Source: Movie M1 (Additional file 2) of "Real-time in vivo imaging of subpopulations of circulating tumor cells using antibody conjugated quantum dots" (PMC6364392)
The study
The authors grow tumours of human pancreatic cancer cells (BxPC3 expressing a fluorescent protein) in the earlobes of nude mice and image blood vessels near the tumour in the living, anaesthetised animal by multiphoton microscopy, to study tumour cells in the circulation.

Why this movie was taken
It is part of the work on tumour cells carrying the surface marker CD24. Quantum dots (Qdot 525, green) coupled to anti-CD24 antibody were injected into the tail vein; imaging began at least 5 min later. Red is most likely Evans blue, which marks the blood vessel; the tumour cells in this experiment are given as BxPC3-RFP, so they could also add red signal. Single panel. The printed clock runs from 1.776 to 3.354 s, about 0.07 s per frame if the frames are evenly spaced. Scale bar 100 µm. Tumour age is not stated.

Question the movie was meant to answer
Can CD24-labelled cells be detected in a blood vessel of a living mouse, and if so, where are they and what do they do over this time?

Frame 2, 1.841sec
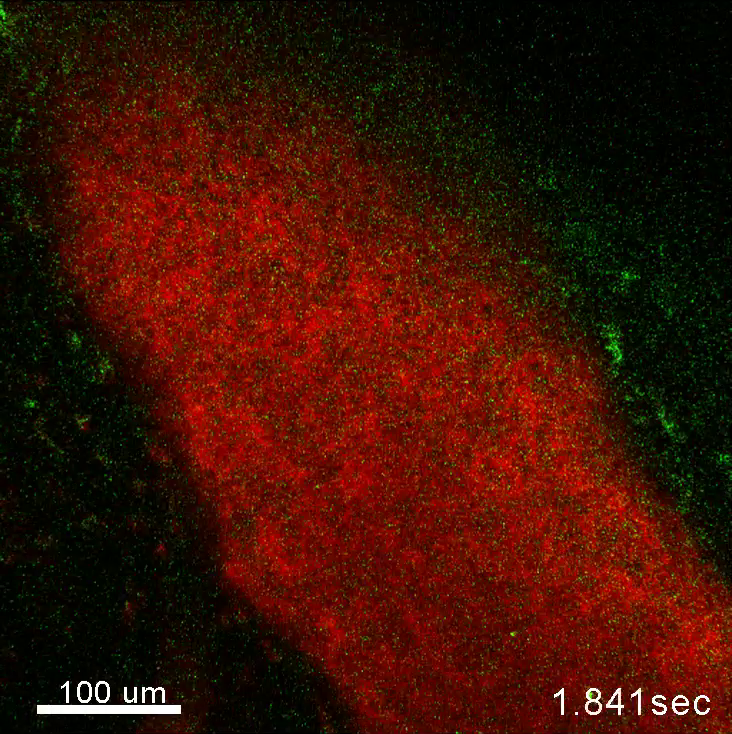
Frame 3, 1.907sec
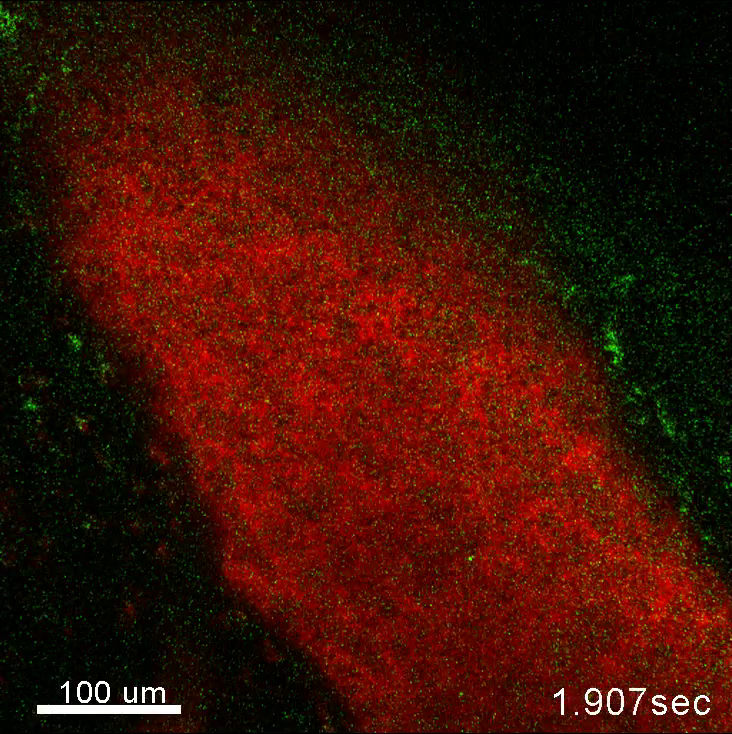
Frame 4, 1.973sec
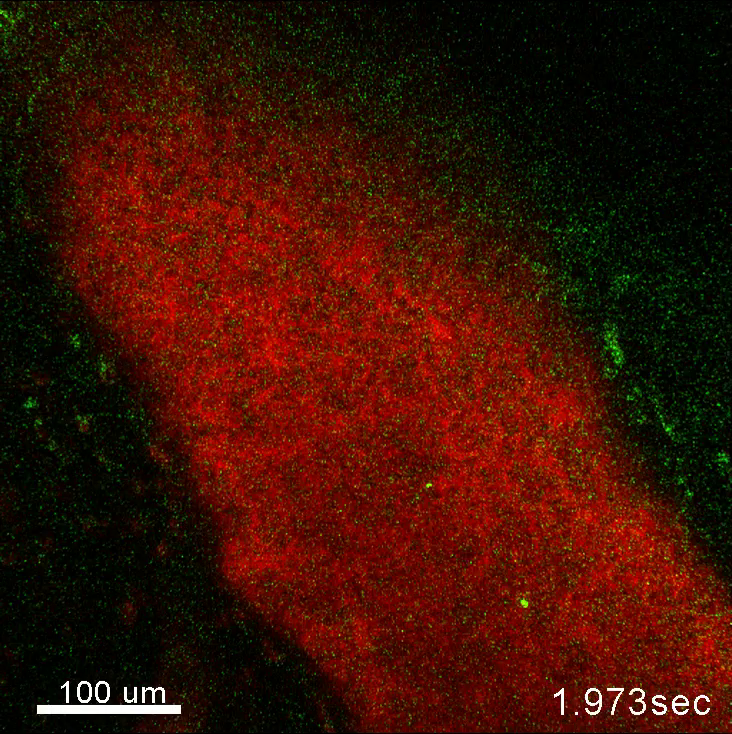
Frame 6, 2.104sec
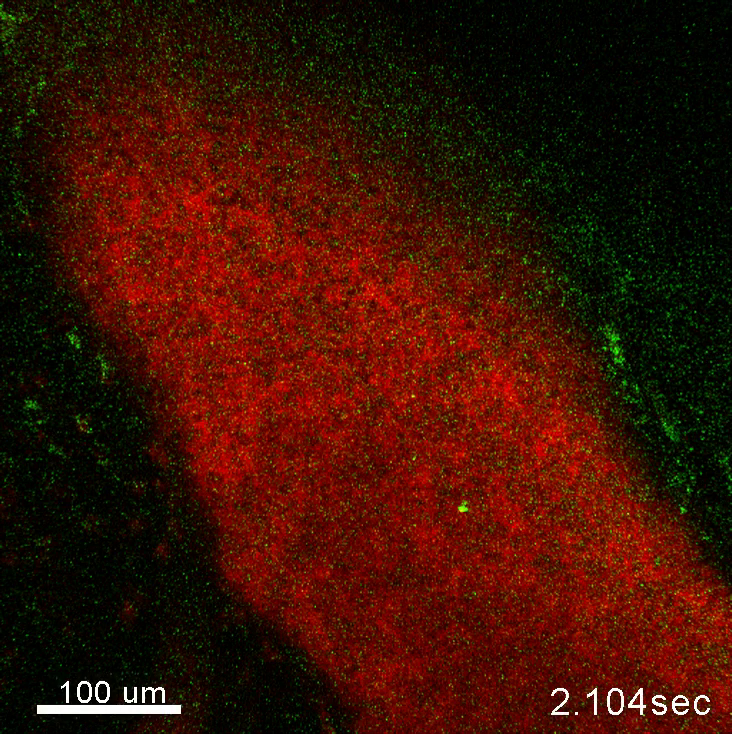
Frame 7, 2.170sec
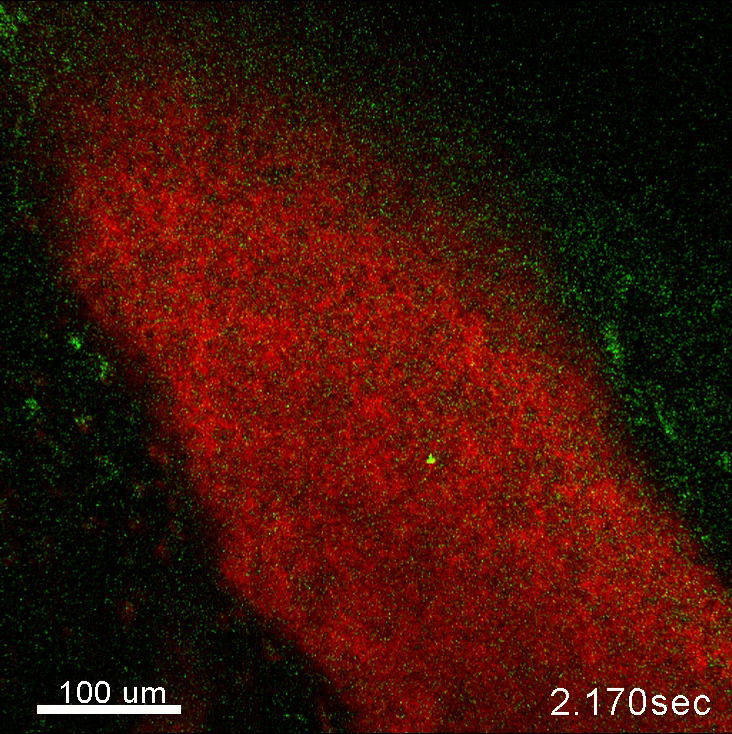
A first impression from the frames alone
The number of labelled particles implies a concentration in the range of blood cells, not rare circulating tumour cells. Roughly ten distinct moving candidates cross the field in about 1.6 s. The imaged slab is about 250 µm wide and flows at about 0.7 mm/s. If the optical section is assumed to be 10-20 µm thick, about 3-6 nL passes in that time, which implies on the order of 10^3 labelled particles per µL. This is only an order of magnitude, because section thickness and detection efficiency are unknown. Circulating tumour cells are normally far rarer, whereas leukocytes occur at thousands per µL. Mouse CD24 is carried by several blood cell types, including B cells, which nude mice retain, and neutrophils, so antibody cross-reaction, Fc binding or conjugate aggregates could supply these particles. The antibody's species specificity is not stated in the background.

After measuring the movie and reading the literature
Too many labelled specks for rare tumour cells
In two movies from one study, green specks taken for circulating tumour cells occur at roughly a thousand or more per microlitre and look only about 2-5 micrometres wide, so most are probably something else, but no test here identifies them.

What would settle this cannot be run: no tumour-free, isotype or bare-dot blood movie exists, the specks carry no second marker, and optical thickness was not measured. What follows is therefore a count plus an inference.

The count is sound. After removing five repeated frames, 7-8 specks can be followed for three or more frames in 1.58 s. They move up the vessel at about 0.5-0.7 mm/s: 21 links run with the flow and none against it, where shuffled frames give about two. Two detections per unique frame in about 0.126 mm² of lumen mean 800-3,200 per microlitre for an assumed 20-5 µm section. The one other movie able to test this, M2a, gives about 2,200 at 10 µm, from unlinked detections that bunch in time. The labelled-platelet movie returns 0.18-0.77 million per microlitre, roughly right for mouse platelets, so the method is not wildly high.

If systemic, about two million particles would circulate in a mouse given twenty thousand tumour cells. As a local rate, 270-300 per minute exceeds the paper's peak of about 104 for all tumour cells, though in a wider vessel. Other mouse models reach at most 840 per millilitre.

Size adds a clue the first reader did not use. Specks are about 2.7 µm wide in M1 and 1.3-3.1 µm in 13 picked from M2a. In M3 a GFP-positive body moving in flow is imaged at 8-11 µm. This speaks against intact tumour cells and also against leukocytes, unless label is patchy. But the RFP 'CTCs' in Fig 2 also look only 2-4 µm, so size is not decisive. I withdraw an earlier 12 µm figure for the slow cell: that measurement most likely caught a drawn circle.

M3 is weak support: of about five dot-positive bodies, one has clear GFP, one is ambiguous and about three show none, yet the clear one loses its green in many frames.

Both CD24 figures, 5 and 6, were opened. The only bare-dot control is on the solid tumour; no concentration is given.

Verdict: number and order of magnitude are confirmed in M1 and agree in M2a. That most of these specks are not tumour cells is likely (0.75) but untested; clumps, platelets, fragments and leukocytes cannot be separated. False-positive blood labelling by injected agents is already known, so this is a new case of a known kind and a caution about this dataset.

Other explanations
1. Conjugate clumps, platelets, vesicles or fragments: about 0.45. For: size, brightness, no clear shadow; small specks without convincing GFP in M3. Against: no bare-dot blood image; never tested.

2. Leukocytes, by CD24 cross-reaction, Fc binding or uptake (the first reader's emphasis): about 0.27. For: number; mouse CD24 on B cells and neutrophils (established knowledge). Against: specks are smaller than a 7-10 µm leukocyte and show no rim; clone and species are not given. Patchy or internalised label could rescue it.

3. Mostly tumour cells shed nearby: about 0.18. For: near-tumour vessel; antibody-dependent tumour signal in Fig 6d; Fig 2's RFP specks are equally small. Against: number, size.

4. A rare labelled fraction of red cells: about 0.03. 

5. Noise, bleed-through or repeats: about 0.02, against it 0 backward links and 0 negative peaks.

About 0.05 is left for anything else.

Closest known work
PMC12842603 (opened) is nearest: injected tumour-targeted fluorescent agents label non-cancer blood cells in tumour-free mice (over 600 and over 1,700 cells/mL), giving false-positive CTC counts. Same principle; different agents and detector, and about 1,000-fold fewer. What is left as new is only the estimate for this dataset: about 10^3/µL, 2-5 µm.
PMC7677561 (opened): 0.38-21 CTCs/mL (Lewis lung) and up to 840/mL (myeloma) in mice, against about 10^6/mL here; other models, far from a tumour.
PMC5186806 (opened): CD24 on many cell types, exosomes and microvesicles; no dots.
PMC2599752 (abstract only): prothrombotic effects of dots; a lead.
PMC11615809 (abstract only): dot-induced neutrophil recruitment; a lead.
PMC6364392: the source. No published critique was found.

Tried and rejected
WITHDRAWN: my earlier statement that the slow extravascular cell measures about 12 µm 'by the same rule'. The 12.6 µm region in a check came from a crop containing the drawn white circle and most likely measures that annotation; the method also differed from a check. By eye against the 20 µm bar in M2b the cell is about 10 µm, an estimate only.

Noise and repeated frames as the source: rejected by backward links, shuffling and negative peaks. Threshold z 6-7: noise-rich. 

Inconclusive: dye shadow or RFP at specks. M1 shows a small red rise and shallow ring; M2a red inside minus around ranges from about -26 to +52 with no pattern. Saturation and green bleed-through limit both. The 13 M2a specks sized were hand-picked.

Against the M3 reading: the large body shows clear green only in frames 16-20 of its passage, so lack of green in small dim specks does not prove they lack GFP; the 4.5 µm body reaches z 6.8-7.8 in two frames.

M4 density is 0.18-0.77 million/µL, depending on threshold and thickness, against about 1 million accepted for mice: a rough check only. First M2a script failed for memory.

